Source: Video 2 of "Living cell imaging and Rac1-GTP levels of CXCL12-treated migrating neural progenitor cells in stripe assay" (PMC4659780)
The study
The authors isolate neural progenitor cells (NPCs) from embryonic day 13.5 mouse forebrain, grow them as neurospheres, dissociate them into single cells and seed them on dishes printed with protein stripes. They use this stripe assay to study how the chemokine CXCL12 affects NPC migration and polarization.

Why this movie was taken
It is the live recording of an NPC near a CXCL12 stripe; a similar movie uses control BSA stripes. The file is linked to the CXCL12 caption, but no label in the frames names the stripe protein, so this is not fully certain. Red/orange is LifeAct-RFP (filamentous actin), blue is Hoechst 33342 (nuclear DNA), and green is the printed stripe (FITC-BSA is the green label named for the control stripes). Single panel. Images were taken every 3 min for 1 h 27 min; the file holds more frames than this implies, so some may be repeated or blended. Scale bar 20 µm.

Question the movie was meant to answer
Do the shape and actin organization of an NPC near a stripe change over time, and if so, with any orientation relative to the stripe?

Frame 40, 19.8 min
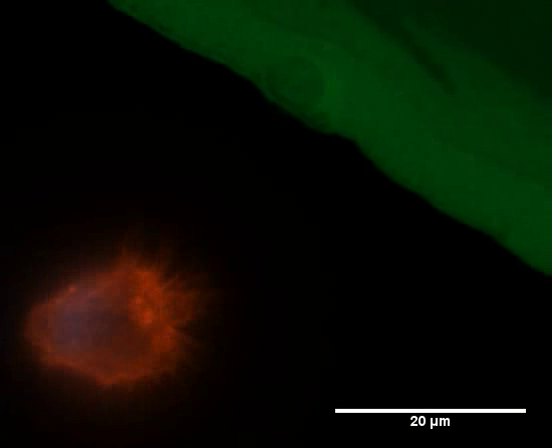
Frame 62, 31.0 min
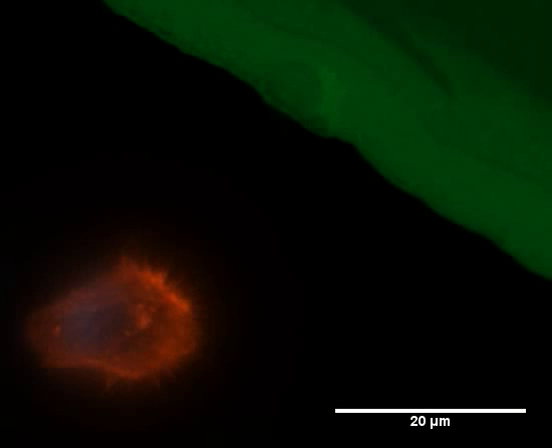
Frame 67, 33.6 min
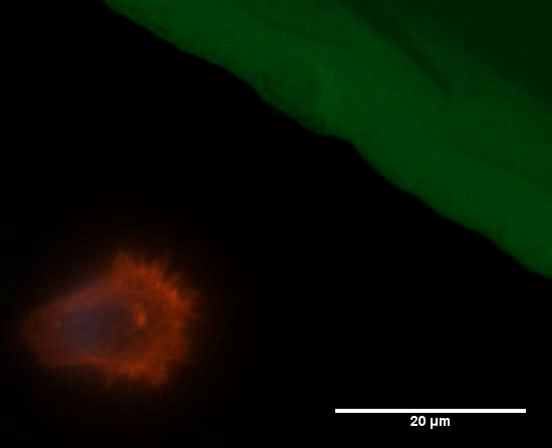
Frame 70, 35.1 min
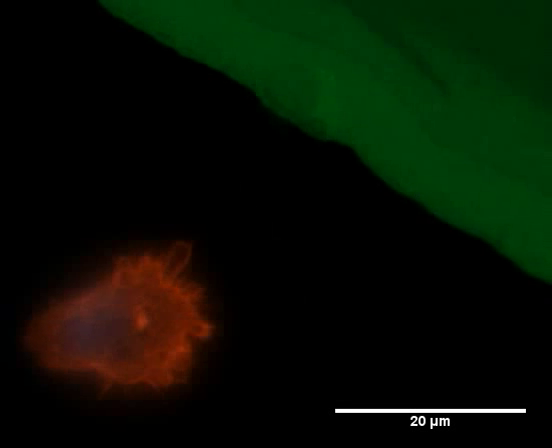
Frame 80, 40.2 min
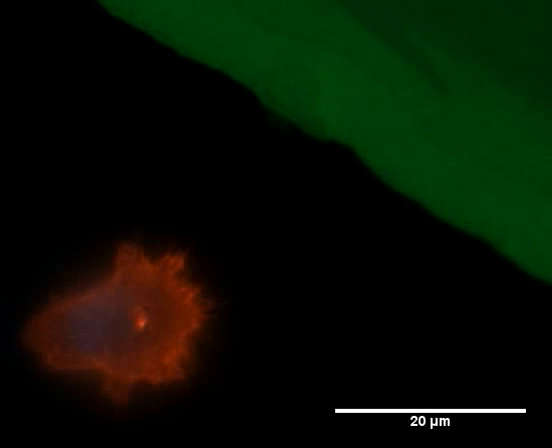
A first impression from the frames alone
Scattered LifeAct clumps condense into one stationary juxtanuclear spot, and the nucleus closes on it. Frames: several bright dots behind the fan at 19.8 min become an elongated body by about 24-34 min and one compact spot by about 40 min. The spot then holds position for over 45 min while filopodia, lobes and loops turn over around it. Earlier measurements put its movement at about 0.3 µm, while the nucleus-to-spot gap narrows from about 7 to 5 µm by 44 min. Established: in migrating neurons the nucleus can translocate toward the centrosome, and centrosomes can nucleate F-actin. Inference: the spot could be a centrosomal or Golgi-associated actin focus that condenses as the cell polarises and marks where the nucleus is going. A ventral podosome-like core, a dorsal ruffle, or LifeAct-RFP accumulating in endosomes or lysosomes would look similar. The background does not mention this structure. Its brightness after 69.2 min is confounded by an imaging change.

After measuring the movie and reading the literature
Actin-probe dots become one fixed spot by nucleus
In one spreading neural progenitor cell, a few dots of the actin marker behind the front gave way to a single bright spot that stayed fixed over the dish for about 48 minutes, while the nucleus first moved about 2.5 micrometres towards it, then stopped and drifted slightly back.

The structure cannot be named from this file: there is no organelle marker, z-stack or bleaching test, and the behaviour is seen in 1 of 1 spreading LifeAct cell. The only other LifeAct cell, a control, lacks it but stays round, so its absence says nothing about CXCL12. The third movie is brightfield.

What is seen is this. As the cell flattens, two or three actin-probe dots lie behind its front at 20-29 min, and by 38 min most of the local signal is one body. Its long axis falls from 2.2 to 1.1 µm, with similar integrated signal at 20 and 41 min. Blurring the later compact spot does not recreate the early multi-dot form. The movie holds only about 29 real images, so fusion of dots is inferred. A faint second peak returns later.

The field drifts about 4 µm. Corrected against the printed stripe with a validated tracker, the spot holds to 0.05 x 0.07 µm (SD) from 38 to 86 min, while filopodia and lobes change.

The nucleus moves about 2.5 µm towards the spot between 20 and 44 min by raw-blue correlation, and the centroid gap falls from 7.1 to 4.2 µm. Then closing stops. The gap later widens, but I trust this less: of a 1.3 µm backward shift, 0.6 lies within constant imaging, mostly at the nuclear rear. One approach that stops short does not show that the spot marks the nucleus's destination.

Focus is a caution. The stripe edge blurs from about 35 to 68 min, and the spot's sudden brightening coincides with its start. Its width stays about 1 µm to 68 min, and one body survives refocusing. Brightness after frame 137 is near saturation and was not used.

The paper says only that this cell polarised, and none of its three figures shows it. The companion article was unavailable. The nearest paper opened describes centrosomal actin puncta in young neurons, nearly all lasting seconds; what is left is one long-lived spot in one progenitor. CXCL12 lowers centrosomal actin in T cells. Invadopodia near the nucleus can last over an hour, and red proteins can aggregate or collect in lysosomes.

I slightly favour trapped or clumped probe (40%) over centrosome/Golgi actin (30%), a ventral contact (20%) and ruffle or optical-section effects (10%). Photobleaching with centrin and LysoTracker would decide.

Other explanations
1) Centrosomal/Golgi actin focus marking nuclear direction, about 30%. For: position, 2.5 µm nuclear approach, F-actin puncta near centrosomes in young neurons. Against: those puncta mostly last under 15 s and 0.22% last 241-300 s in 5-min films; our 3-min sampling cannot exclude turnover in place. The nucleus stops about 4 µm short (centroid) and does not reach the spot in the remaining 42 min; 1 approach in 1 cell cannot show a destination role.
2) Ventral invadosome-like contact, about 20%. For: fixed to the substrate while the nucleus moves; invadopodia can be few, near the nucleus and stable over 1 h, podosomes last minutes. Against: a single spot, no ring seen, no z or degradation data; after 44 min the cell centroid also moves only about 0.7 µm, so fixity is weak evidence.
3) Dorsal ruffle remnant or change of optical section, about 10%. For: dots appear where the front fan lay at 15-20 min; brightening coincides with a focus shift. Against: the blur test, survival after refocus, long life.
4) Debris under the cell: unlikely; no peak at that site at 8.6-15 min (DoG -3 to -6), but overlying signal limits the test.

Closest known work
Nearest: PMC6893363 (opened). Same: several somatic LifeAct/phalloidin F-actin puncta near the nucleus, in young rodent neurons. Differs: centrosome identified, puncta blink and mostly last seconds; high LifeAct stabilises somatic actin fibres. Left as new: one spot persisting about 48 min after several dots, in one NPC. Others: PMC12307229 (opened): central F-actin pool between front and nucleus in confined dendritic cells; differs in cell type and trigger. PMC12457651 (opened): CXCL12 lowers centrosomal actin in T cells; opposite to a growing spot. PMC10695954 (opened): interneuron nuclei move towards the centrosome and CXCL12 acts through the cilium; no actin spot in the passages read. PMC3423073 (opened): microglial podosomes, long-lived invadopodia. PMC9278655 (opened): red-protein aggregates/lysosomal accumulation. PMC4802043 (abstract only): centrosomal actin tethers the lymphocyte nucleus.

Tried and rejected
Earlier statement of a firm 1.8 µm nuclear retreat: narrowed, because raw-blue correlation gives 1.3 µm, 0.6 within constant imaging, mostly at the rear edge. First stripe registrations were unreliable; replaced by checked template matching. Raw-blue Otsu segmentation was contaminated by red; replaced by unmixing and profile correlation (synthetic +10 px recovered as 1.05 µm). Rear punctum too faint as a reference (6-13 grey levels). Green/red autofluorescence test inconclusive. Post-137 brightness and width discarded.

